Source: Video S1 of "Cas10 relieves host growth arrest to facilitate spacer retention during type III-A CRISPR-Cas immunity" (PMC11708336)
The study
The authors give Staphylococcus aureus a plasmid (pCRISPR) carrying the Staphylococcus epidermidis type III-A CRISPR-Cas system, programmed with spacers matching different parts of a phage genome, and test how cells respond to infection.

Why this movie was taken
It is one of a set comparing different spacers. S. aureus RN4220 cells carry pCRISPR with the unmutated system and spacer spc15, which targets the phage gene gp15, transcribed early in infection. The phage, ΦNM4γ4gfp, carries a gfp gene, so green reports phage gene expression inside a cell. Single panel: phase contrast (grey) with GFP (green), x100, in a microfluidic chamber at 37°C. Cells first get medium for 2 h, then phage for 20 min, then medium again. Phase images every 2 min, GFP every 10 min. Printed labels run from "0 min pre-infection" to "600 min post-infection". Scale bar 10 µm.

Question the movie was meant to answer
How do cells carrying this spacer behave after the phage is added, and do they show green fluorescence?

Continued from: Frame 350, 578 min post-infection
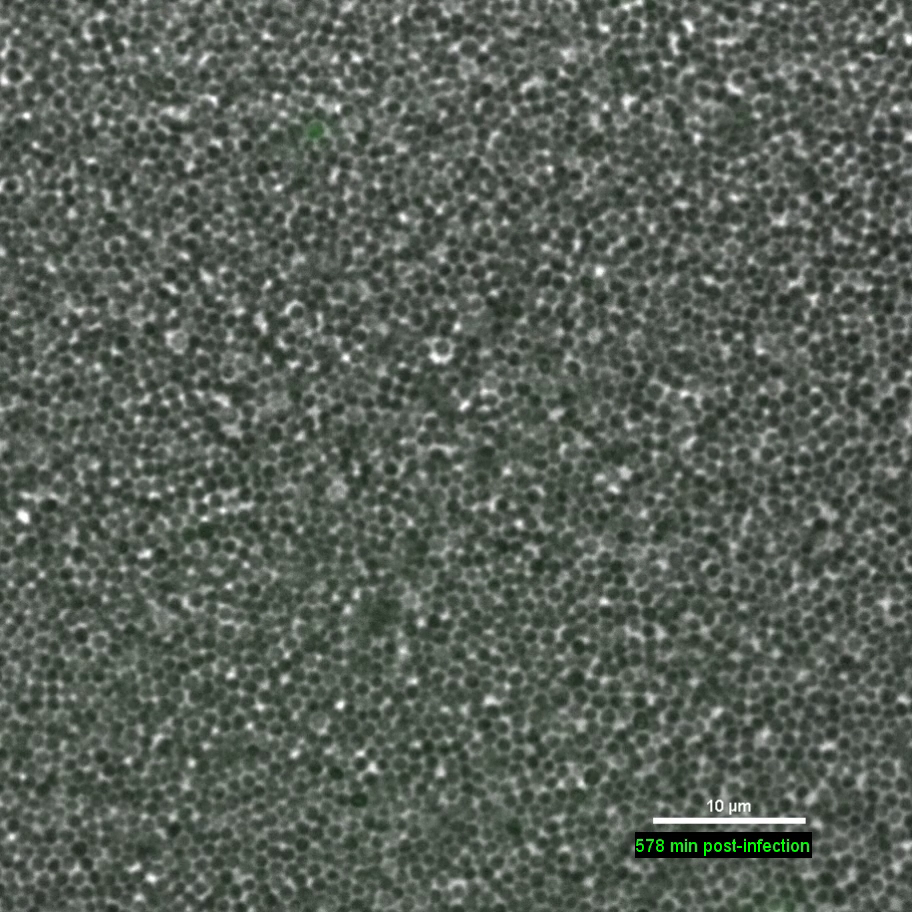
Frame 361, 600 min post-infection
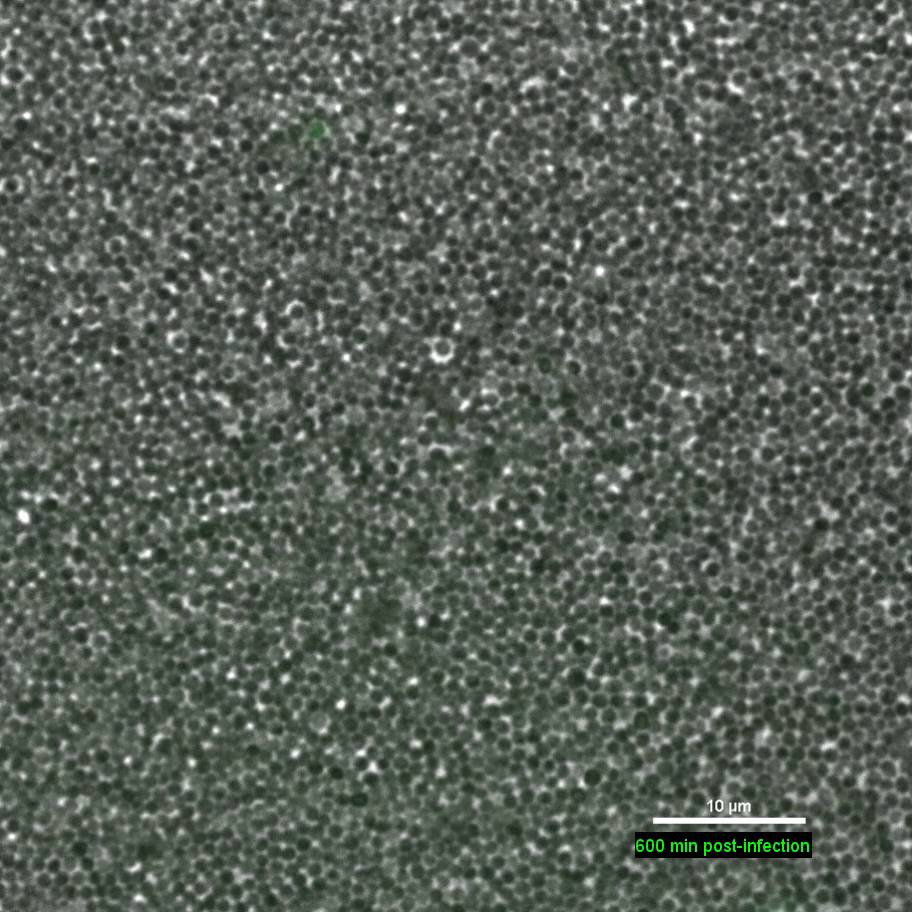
The immune population ends the movie alive and packed, with its growth now close to a standstill. Over these 22 minutes nearly all cells keep the same neighbours and the layer neither loosens nor clears, which strengthens the idea that they are jammed and probably short of space or nutrients. Slow division balanced by cells squeezed out of the layer remains possible. The brighter contacts between cells at 600 minutes appear together across the field, so they reflect focus rather than lysis.

The last member of the original GFP-positive pair stays faint and in place, probably holding stable GFP from earlier phage expression, and weak signal persists at the lower edge. The ring-like pale cell still has intact neighbours.

Overall, cells carrying spc15 paused after phage arrived, then mostly recovered and multiplied, with GFP confined to rare cells. That fits early Cas10-Csm targeting that limits phage while allowing recovery, though the movie shows neither phage DNA clearance nor Csm6 activity directly.

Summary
Each cell carries a type III-A CRISPR system that detects RNA. From other work, when its guide pairs with phage RNA (here gp15), Cas10 cuts DNA and makes cyclic oligoadenylates, which activate the RNase Csm6 against host and phage transcripts, slowing growth until foreign nucleic acids are cleared (PMC9762709).

Before phage, most pairs grew into packets of six to ten cells by 90 minutes. Division continued for about 10 to 20 minutes after infection, then nearly stopped until about 70 minutes, with most cells intact and GFP-negative. Many separate packets then resumed growth, and by 144 minutes the central one had more than doubled. Probably cells cleared phage and Csm6 quietened, though neither step is visible.

Growing colonies merged from about 200 minutes and filled the field by about 352. Rare cells became GFP-positive from about 100 minutes. One of them probably lysed at about 312 minutes, and a few other cells turned pale, but no lysis zone formed. Cells deep in the colony stopped shifting from about 380 minutes and the rest by about 548, probably limited by space or nutrients.

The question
Cells carrying spc15 pause after phage arrives, then most recover and multiply, and nearly all stay free of clear GFP. The stall shows between about 20 and 70 minutes and regrowth by 144; the 186, 242 and 308 minute frames show the expanding population, and the 600 minute frame an intact layer. Distinct GFP stays in a few cells; the late, smooth haze is probably background, as it also appears in packed cells of a companion movie.

Why they pause is answered only with the companion movies. With the same spacer, cells with inactive Csm6 pause only until about 40 to 50 minutes, so Csm6 probably lengthens the stall but need not cause all of it. Most packets whose Cas10 lacks its DNA-cutting (HD) activity stay stalled for hours, which fits DNA clearance allowing recovery. With spc47, most cells shine by 60 minutes, so phage probably reached most cells here too, but infection of each GFP-negative cell is inferred. I have seen no phage-free control.

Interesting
Some large cells stayed undivided while others recovered. One packet near the wall kept seven or eight cells to about 190 minutes. In another beside a support, small cells multiplied around a septated cell that persisted to about 242 and a largest cell that persisted to about 308. They may carry a heavy phage dose, lasting Csm6 activity or damage. The arrest is fairly certain, its cause unknown. Labelled phage DNA, a DNA-damage reporter and tracking in the Csm6 mutant could separate these.

The original GFP-positive cell stayed intact to the end without dividing. The one in the central group brightened and swelled for over two hours, then vanished within two minutes, yet its neighbours did not light up. Phage expression may stall in some cells through late immunity and run to lysis in others, with surrounding immune cells blocking spread. I am moderately sure that no spreading infection followed. A short-lived GFP and a pCRISPR plasmid label would test ongoing expression and plasmid loss.

Before phage, two pairs each had one sister that grew while the other stayed single. If these cells are dormant rather than dead, they might transcribe little phage RNA and so delay detection. This is speculative, as only two pairs show it. A viability dye and tracking of such cells through infection would test it.

